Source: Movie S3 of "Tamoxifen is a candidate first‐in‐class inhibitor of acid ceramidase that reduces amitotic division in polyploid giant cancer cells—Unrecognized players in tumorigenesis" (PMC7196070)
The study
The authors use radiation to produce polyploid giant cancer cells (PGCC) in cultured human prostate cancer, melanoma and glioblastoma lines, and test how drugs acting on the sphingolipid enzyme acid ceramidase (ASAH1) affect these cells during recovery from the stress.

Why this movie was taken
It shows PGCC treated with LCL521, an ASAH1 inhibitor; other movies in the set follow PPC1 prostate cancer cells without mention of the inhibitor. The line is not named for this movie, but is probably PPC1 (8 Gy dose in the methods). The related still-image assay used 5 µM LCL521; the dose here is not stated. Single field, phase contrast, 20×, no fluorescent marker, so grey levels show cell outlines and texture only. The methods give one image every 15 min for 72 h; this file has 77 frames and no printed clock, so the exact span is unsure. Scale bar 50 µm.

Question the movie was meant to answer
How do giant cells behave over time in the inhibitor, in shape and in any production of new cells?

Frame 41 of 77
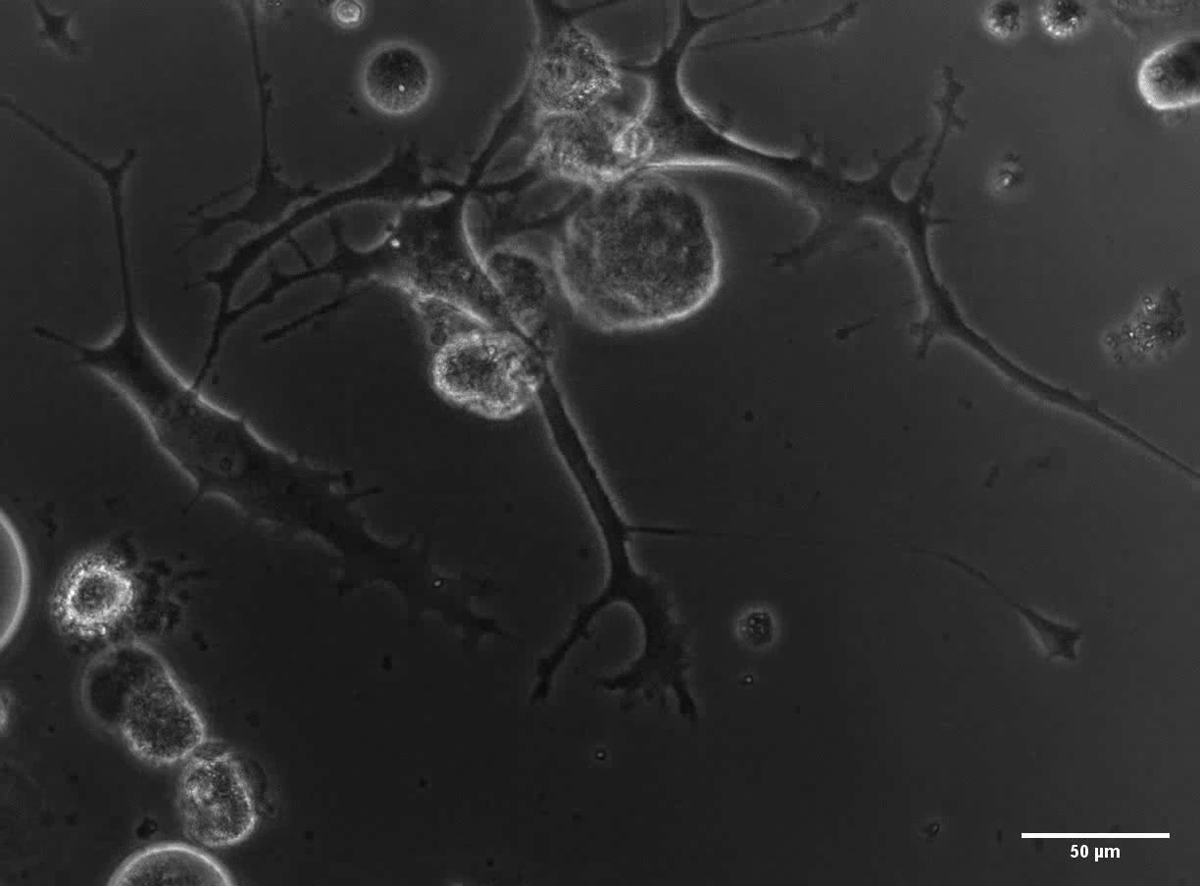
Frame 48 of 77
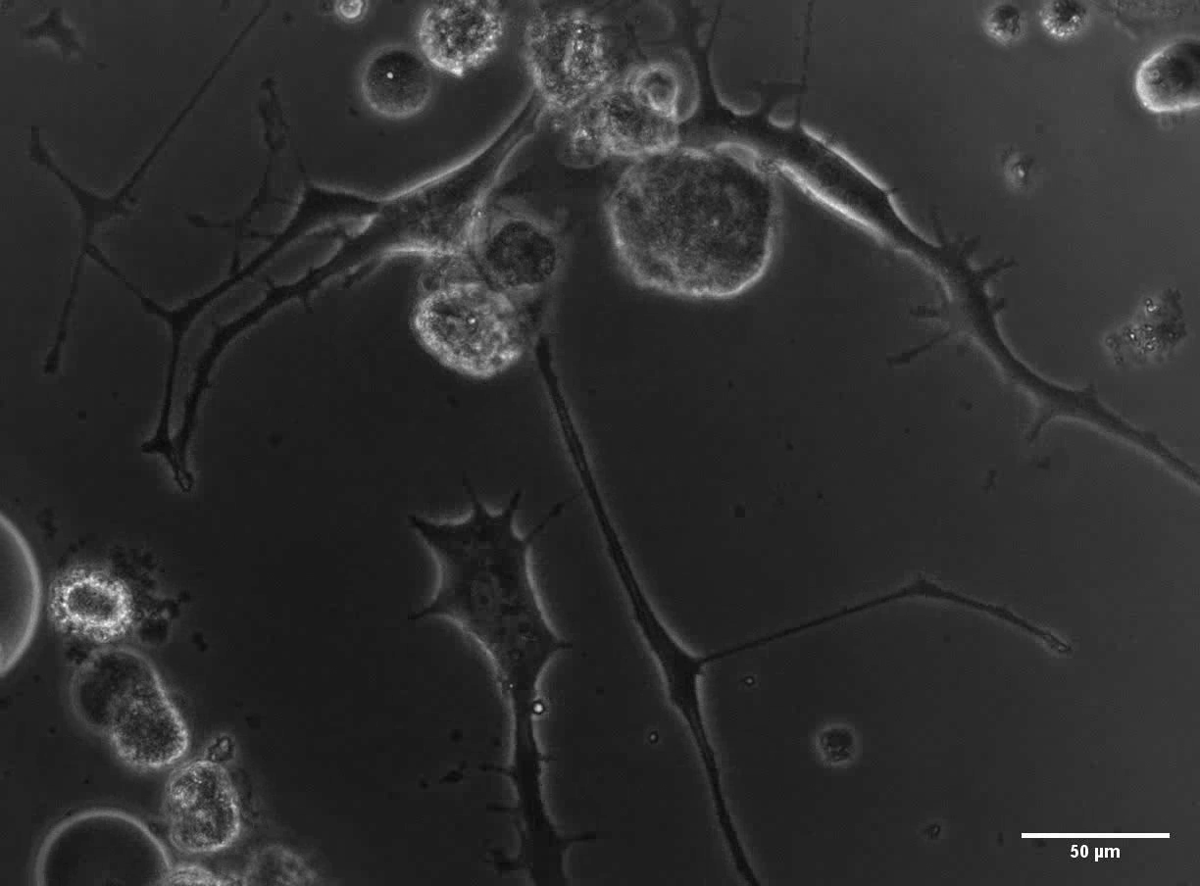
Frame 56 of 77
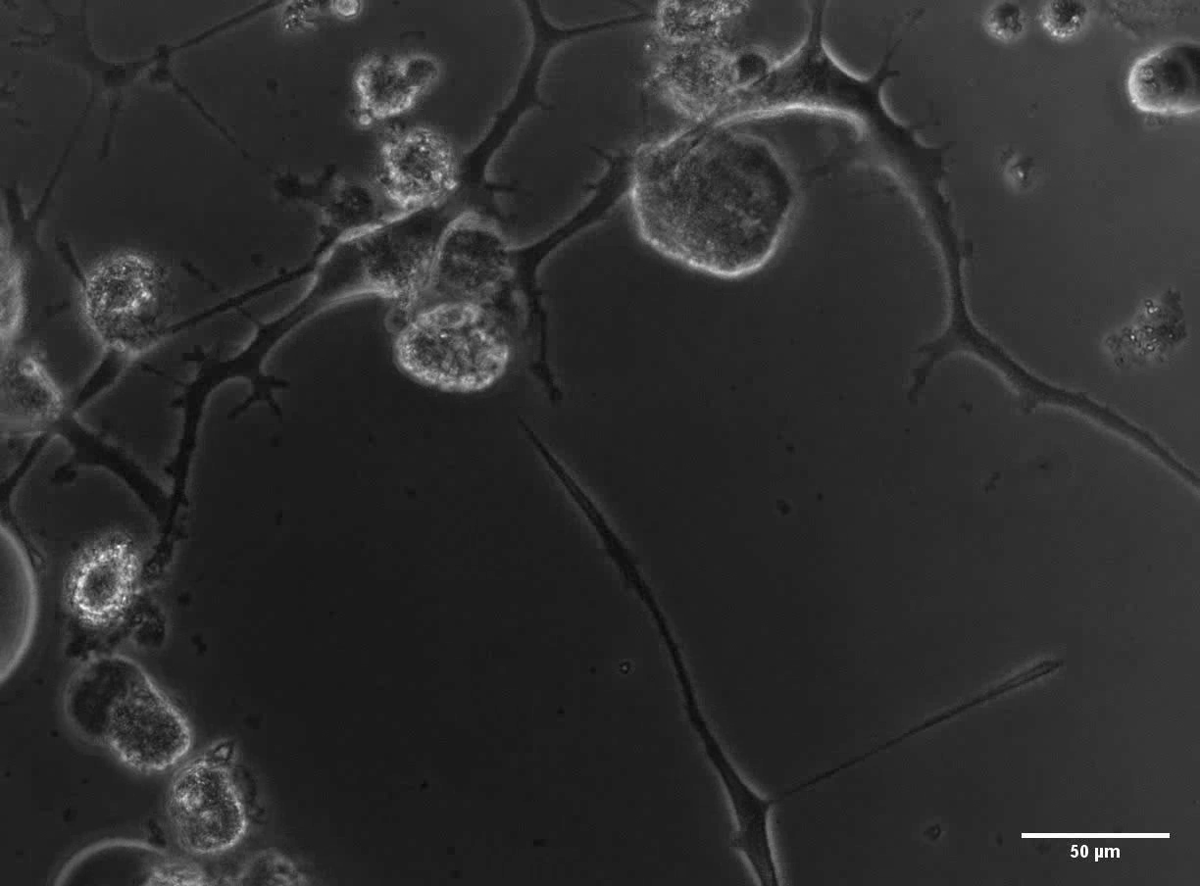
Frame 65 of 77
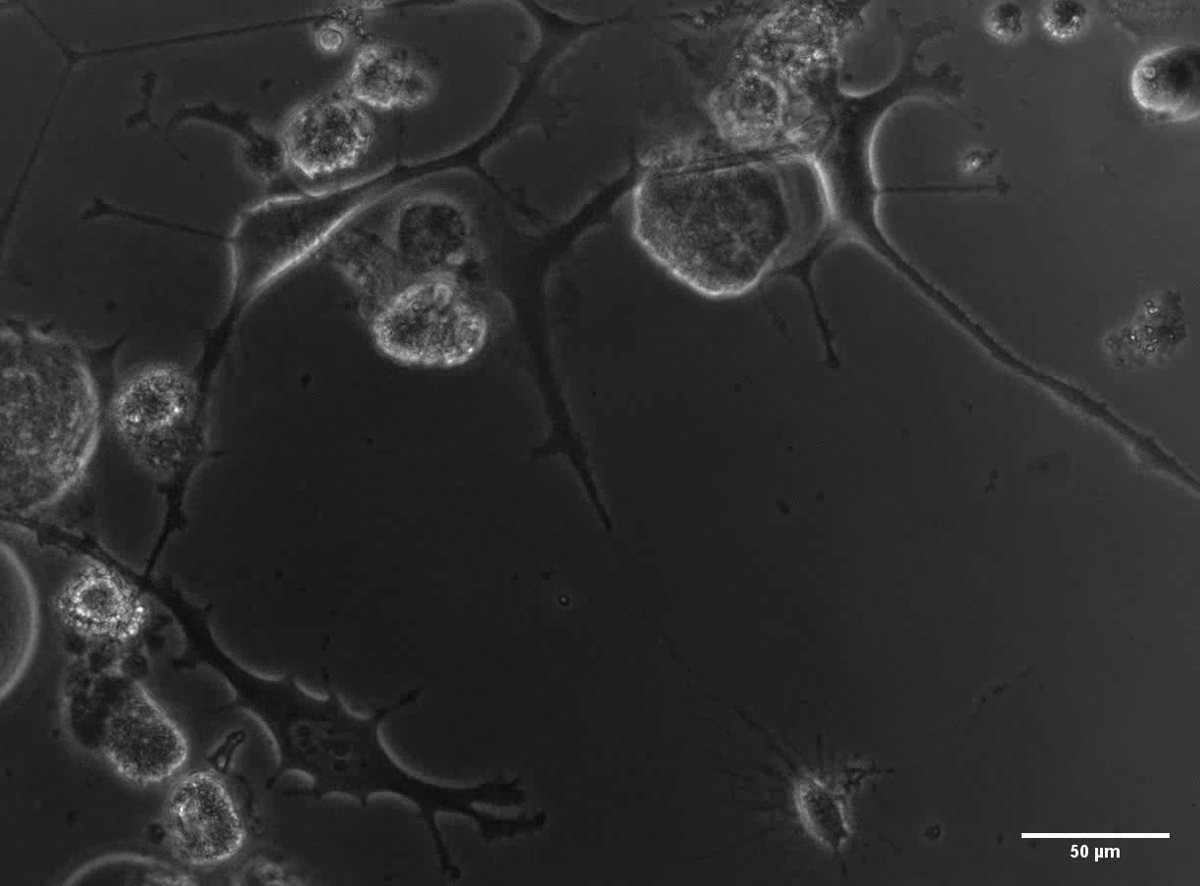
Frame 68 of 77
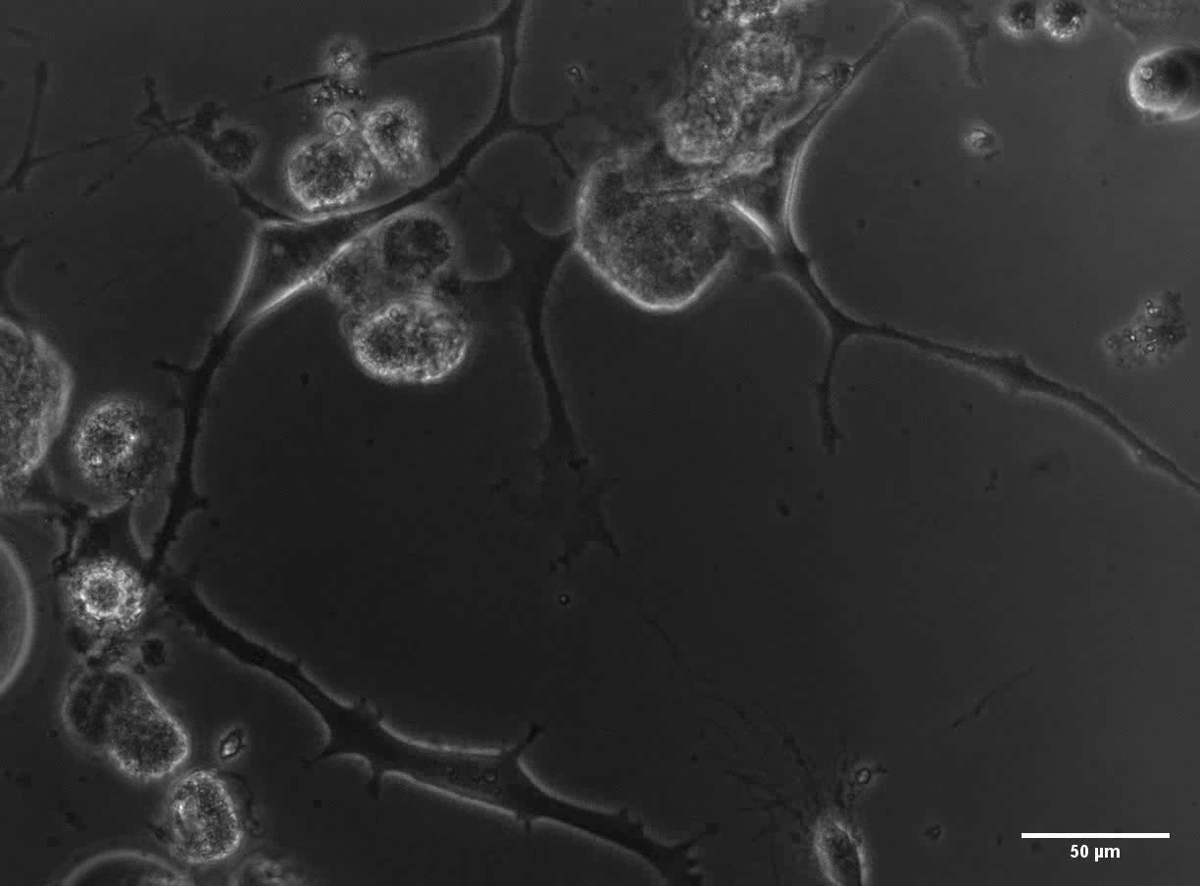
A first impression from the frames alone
A long arm seemingly continuous with a cluster giant thins, separates, keeps moving and collapses to a small compact body: possible arm autotomy or a progeny mimic. Seen: around frames 41-44 a dark strand runs past the blebbed sphere and appears continuous with the cluster giant. By frames 46-48 its upper end has tapered, and by 53-56 it is clear of the cluster. It slides and thins as a branched strand to frame 59, then becomes a body of about 15 by 25 µm by frame 60-61 that persists to the end. No mitosis or nucleus is visible. Inference: a giant may shed a whole arm that behaves for many frames like a small cell. If anucleate, it would be a false progeny in phase-contrast counts. If it carries a nucleus, severing could be a way to release progeny. The alternative is a pre-existing small cell that only overlapped the giant.

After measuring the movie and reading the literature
A slender branched strand leaves a giant-cell cluster
In one movie of drug-treated giant cancer cells, one long branched strand that had touched a cell cluster pulls free and shrinks into a small body, but it may have been a thin separate cell or earlier fragment all along, so the movie does not show a giant cell shedding its arm.

First, what cannot be tested here: there is no DNA or membrane label, so neither the origin nor the nucleus of the departing piece can be settled. My texture test for a nucleus failed its own controls.

The first reader saw a long arm of a giant cell thin, break free and shrink to a small body. In this one movie, for this one strand, the departure and shrinking are real. A branched strand touches the cluster beside the blebbed sphere until frames 53-54, is clear at 55-56, becomes a phase-bright spindle at 59 and a round body at 60. The body, about 19 x 25 µm with its halo, shows radiating fibres, shifts, rounds again and persists to frame 77. Drift is too small to matter.

What it was before is unclear. From frame 40 it is joined at a Y to a second process that has stretched to the lower right since frame 1, and that stays as a tether until the collapse. At 28-30 this process carried its own many-pointed body, as a small slender cell or an earlier fragment might. Measuring it weakened my first version: its cluster end is narrow at frames 30 and 37, but not at 24-29. The lower process looks broad and continuous with the left giant until about 38, which favours the reader. At 41-44 the strand narrows between bright borders, which could be a boundary or only halos. I put an already independent entity at about 50% and a severed giant arm at about 38%: no verdict.

Of two other movies opened, one repeats the kind of event. In S2, with no inhibitor mentioned, two arm ends on one giant lose their stalks and move away, and the paper presents these as daughter cells (Fig 2C). S1 is ambiguous. Movie S3 is offered as failure to extrude progeny, yet one similar-looking departure occurs in it unmentioned. If it came from a giant, either it is not progeny, and shape alone should not define progeny, or release was not fully blocked. That is inference; no rates were or can be compared, and the cause and any drug effect are untested.

The nearest paper I opened is the source itself; related abscission-based budding is published. What is left is a narrow caution about reading phase-contrast progeny, not a new mechanism. A DNA marker plus mosaic membrane labels would decide it.

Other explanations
1. A giant's own arm severs and collapses (the reader's reading), about 38%. For: lower process appears continuous with the left giant to about 38; no thin neck on the right process at 24-29; no nucleus seen; 2 arm ends in S2 lose stalks. Against: continuity lost at 40-44, where the strand narrows between bright borders; right process has its own body at 28-30.
1b. Within that, nucleated progeny release as the authors draw for S2, about 8%. For: resemblance to Fig 2C. Against: no nucleus seen, no lasting respreading or division by 77.
2. Two separate entities that met or fused at frame 40, about 10%. For: a visible Y only at 40. Against: they move as one for about 20 frames and contract together.
3. Drift, focus or splice artefact, about 1%. Drift is small and frame differences have no jump at 54-60.

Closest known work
NEAREST, opened: PMC7196070 (source), S2/Fig 2C, two arm ends detach and are called daughters. Same: stalk, loss of contact, independent body. Differs: no inhibitor; here the strand is long and branched and collapses. Left as new: only that 1 similar-looking departure, of uncertain origin, is visible in the movie offered as failure to extrude.
PMC9142539 (opened at passages; same group): LCL521 and simvastatin give 'long, thin extrusions' (barren branches); suggests stiffer membranes; no detachment in passages read.
PMC12904004 (opened at passages): irradiated HCT116 giants bud progeny by lipid rafts and CHMP4B abscission, with ASAH1 involved; daughters resume division; no arm shedding in passages read.
PMC11394378 (opened at passages): review of amitotic division; nothing on severed arms in passages read.
PMC10723291 (abstract only): a C. elegans migrating cell fragments when Rac is lost.
PMC12341899 (abstract only): enucleated cells still migrate, so movement would not prove a nucleus.

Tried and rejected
Neck test on the right process: went partly against me; no thin neck at 24-29, narrow only at 30 and 37; frame 36 gave an unusable 17 µm reading from a bad path. Nucleus texture test: body at 28-30 local SD 3.9-4.3, strand at 42 1.6, control nuclei 3.6-5.5, but one control disk gave 0.68; does not discriminate. Area of S2 daughters: segmentation picked specks and arms, no size comparison claimed. Dark-area segmentation at 42, 43, 49 merged neighbours or caught a piece. Left-process root widths drop to 0 beside the sphere at 33-38, a halo artefact, so they neither show nor exclude a break. Drift/splice rejected. No metaphase or division figure seen. Literature searches gave no direct match; the 2019 neosis paper was not returned.

